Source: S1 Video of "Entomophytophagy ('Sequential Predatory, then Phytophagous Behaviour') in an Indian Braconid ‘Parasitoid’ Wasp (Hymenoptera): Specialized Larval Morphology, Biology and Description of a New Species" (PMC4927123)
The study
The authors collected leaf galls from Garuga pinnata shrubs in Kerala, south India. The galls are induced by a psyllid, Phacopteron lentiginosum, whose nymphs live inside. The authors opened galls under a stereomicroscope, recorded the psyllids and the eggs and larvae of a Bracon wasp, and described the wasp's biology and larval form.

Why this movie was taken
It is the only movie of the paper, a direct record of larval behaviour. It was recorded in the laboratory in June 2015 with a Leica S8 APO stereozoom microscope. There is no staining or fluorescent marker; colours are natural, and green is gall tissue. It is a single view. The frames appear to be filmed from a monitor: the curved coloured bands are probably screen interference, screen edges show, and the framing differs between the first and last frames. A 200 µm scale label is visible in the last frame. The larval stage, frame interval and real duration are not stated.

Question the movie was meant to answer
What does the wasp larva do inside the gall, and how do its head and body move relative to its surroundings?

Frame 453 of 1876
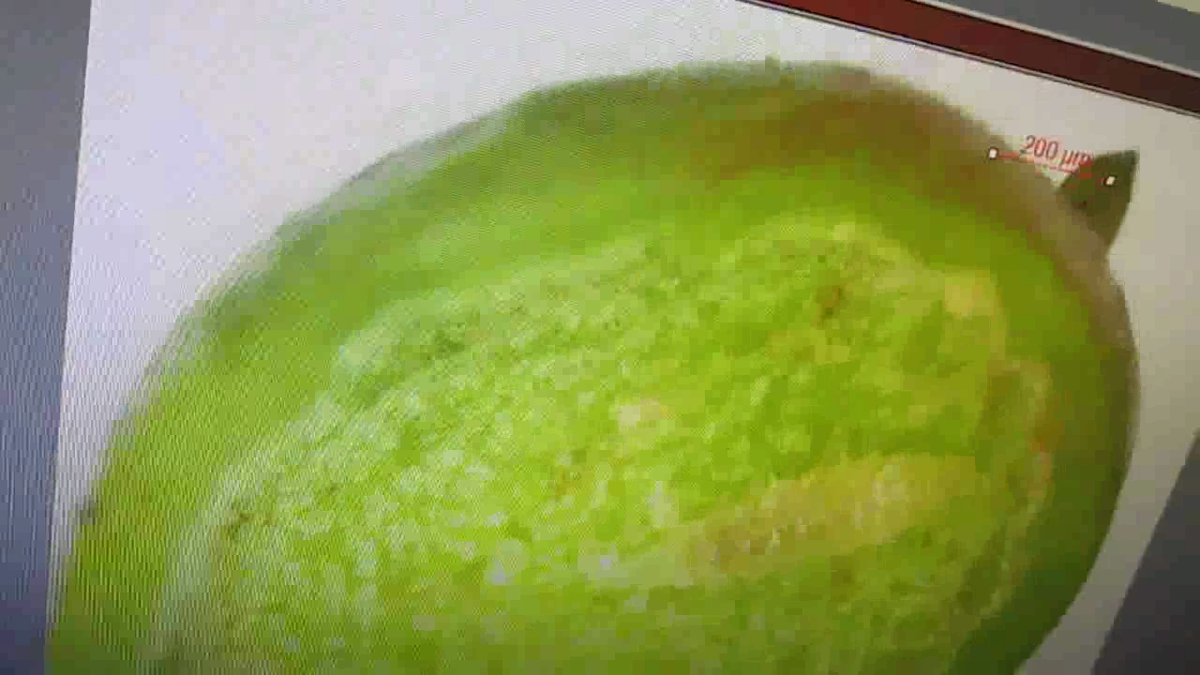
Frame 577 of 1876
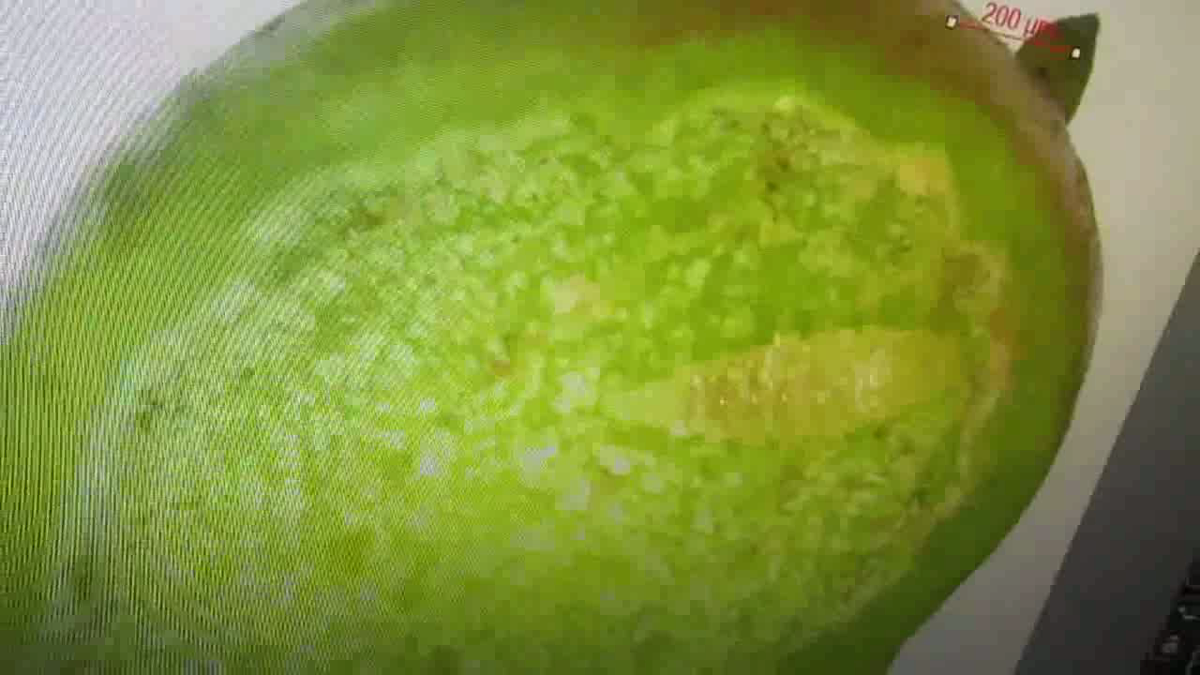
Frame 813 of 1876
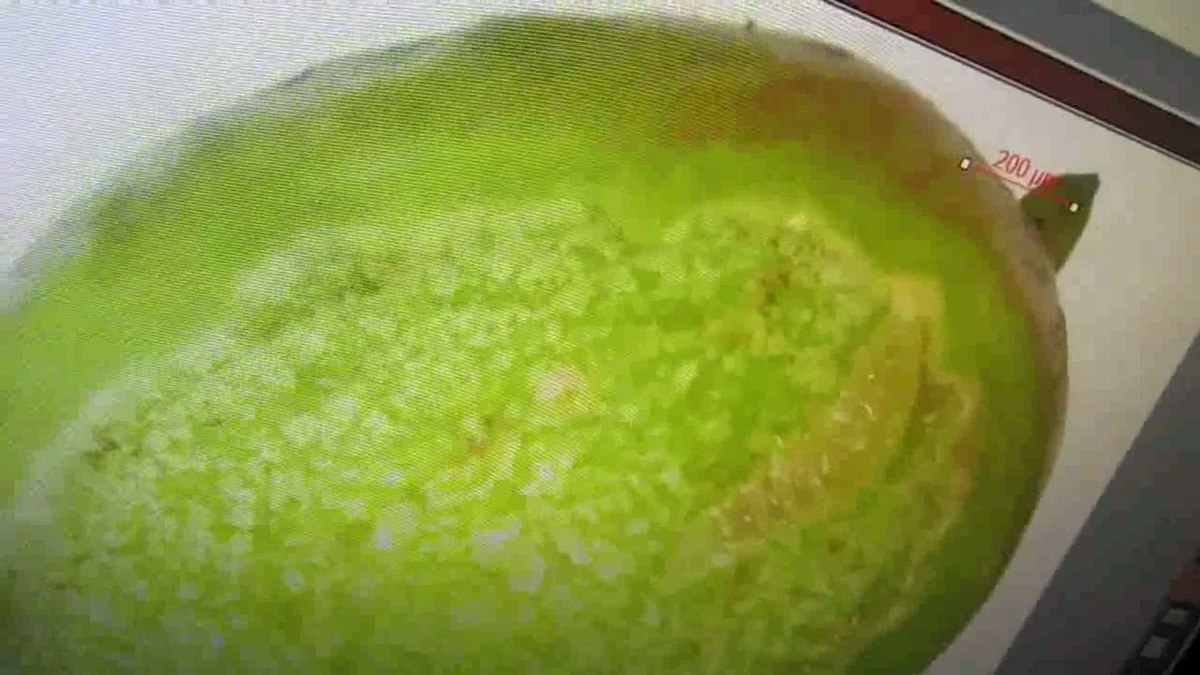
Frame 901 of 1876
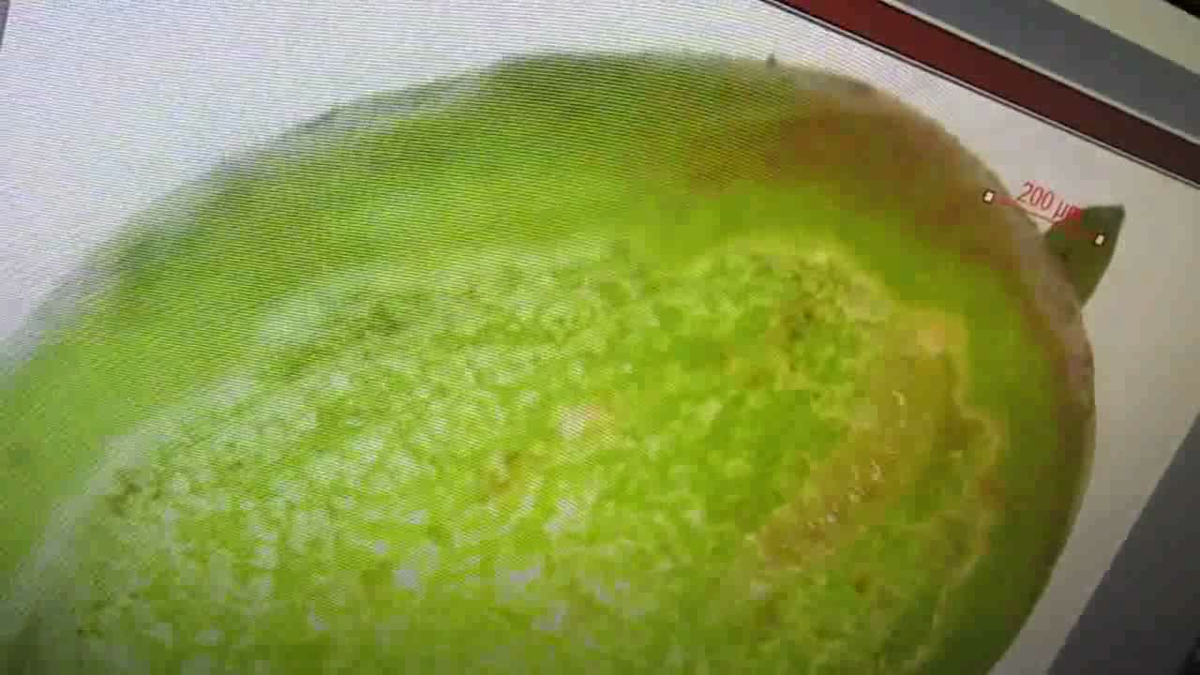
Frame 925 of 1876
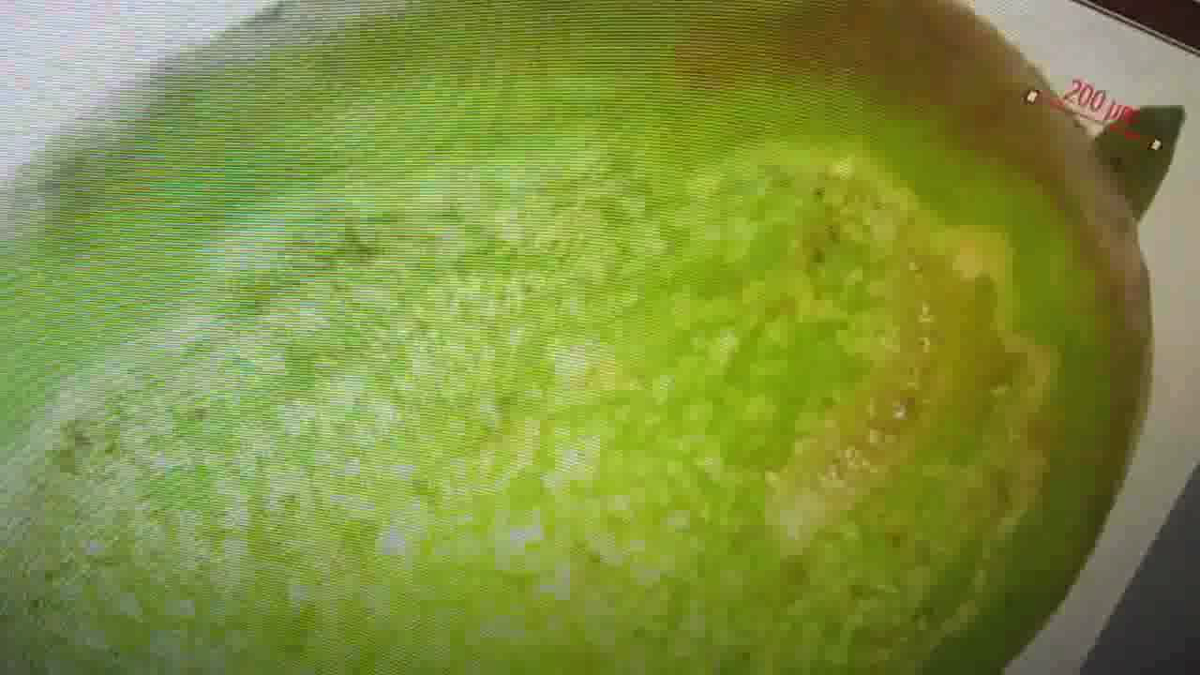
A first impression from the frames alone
Segmental bumps and the later bright row may be one set of raised gripping structures, and opening the gall may have removed the surface they press on. Seen: evenly spaced bumps stand out on one flank around 577-642. Later a regular row of bright marks (about 45-50 µm apart) runs along the same side of the body relative to the presumed head and faces the opened side. The marks move one after another during contraction waves. Known: another gall-dwelling Bracon larva has rows of protuberances on its back. Inference: this legless larva may brace its raised back against the chamber roof while its belly holds the floor. With the roof cut away the row meets only air, which might help explain why full waves give little headway.

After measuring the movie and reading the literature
Known back tubercles; missing-roof idea not supported
In this single film a wasp larva shows spiky bumps on one flank and a regular row of bright marks along its trunk; the paper already describes its gripping back tubercles, and the idea that removing the gall roof stops it from moving is untested and not supported.

The key test, crawling with and without a roof, cannot be run: there is one larva, one movie, and no closed-gall control. What follows concerns only this larva.

A legless wasp larva crawls over the inner surface of an opened psyllid gall and ends with its head at the chamber wall. The first reader proposed that flank bumps and a later row of bright marks are one set of gripping structures, and that removing the roof explains small headway.

Seen. After stabilising the hand-held recording on gall tissue, pale spikes stand on the upper flank in frames 577-689 and move with the trunk. Only 2-4 are distinct, and irregularly spaced. The bright row is real: median interval 25.7 px (n = 289 repeated intervals), autocorrelation 0.45 against 0.07-0.26 on four control lines. The interval is about 7-8% of body length, near one segment. The on-screen bar gives about 44 µm but would make the larva shorter than its species' egg, so micrometres should not be used. The marks are whitish and break up and re-form from tail towards head as a contraction passes. Mid-body bright marks and flank spikes share the same frames, which speaks against simple identity.

Inferred. Larvae of this species bear dorsal chimney-like tubercles with eversible tips, said to hold them in place while feeding (Figs 2 and 3). The spikes are very probably these. The row is probably wet reflection from segmental relief, with or without the tubercles; Fig 4A shows similar dashes.

The roof idea is the only part not found in the paper. In its favour, steps are small, about 6-8% of body length. Against it, the tail was further forward in 3 of 3 steps read without any roof (by eye), the larva covered about 0.6 body length before its head met the wall, and in Fig 1C, another gall, the chamber is several body thicknesses wide. Late slowing coincides with the head at the wall and a crack in the tissue there; the authors caption the film as feeding. This link is timing only.

Nearest papers opened: the source itself, then PMC8810843, a gall-dwelling Bracon with dorsal protuberances. Conclusion: structures and a holding role are published; identity of bumps and bright marks is unproven; the roof explanation is unlikely (about 5%) and untested.

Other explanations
1. Missing roof disables a back brace (reader's view), about 5%. Decisive test, advance with and without a roof, was not run and cannot be from this film. For: tubercles are dorsal and said to aid holding; steps are small (6-8% of body length). Against: the tail was further forward in 3 of 3 steps read in the opened gall; about 0.6 body length covered before the head met the wall; in Fig 1C the chamber is several body thicknesses wide, so a larva on the floor would not reach a facing roof (a different gall and larva). 
2. Row is light geometry on intersegmental folds only, about 40%. For: white, zigzag, re-forms at nearly the same gall positions after the wave. Not decisive: a one-segment step gives the same pattern. 
3. Spiracles, tracheae or pale internal bodies, about 15%. For: segmental; Fig 2A pale flank spots, Fig 2B white tubes. Against: brightness and shape change quickly with posture. 
4. Moiré or compression artefact, under 5%: row persists with and without moiré and is absent as a strong signal on control lines.

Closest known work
PMC4927123 (source, opened): same species; reports the dorsal eversible tubercles and a holding role in feeding. Left over: the row of bright marks as such, crawling steps, and the untested roof idea. 
PMC8810843 (Bracon predatorius, opened): gall-dwelling Bracon larva with dorsal protuberances that wriggles between erineal hairs; no grip or roof test in the passages read. Probably the 'other Bracon' the reader recalled. 
PMC5242259 (Ormyrus larvae in galls, opened): anterodorsal protuberances as morphology; no locomotion in the passages read. 
Searches on dorsal bracing in legless tunnel larvae found no specific paper. Dorsal ambulatory swellings in tunnel-dwelling larvae are general knowledge, not checked here.

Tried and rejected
SIFT was unavailable and a first ORB run returned nothing; a lighter ORB chain worked. Micrometre values rejected: bar conflicts with egg and gall sizes. Mark position after the wave, as a test of light geometry against cuticle marks, rejected because a one-segment step aliases with no step. Even spacing of bumps rejected. Other waves were checked only by eye at 8-frame steps; a full wave count and speed in seconds were not obtained, as the frame interval is unknown.

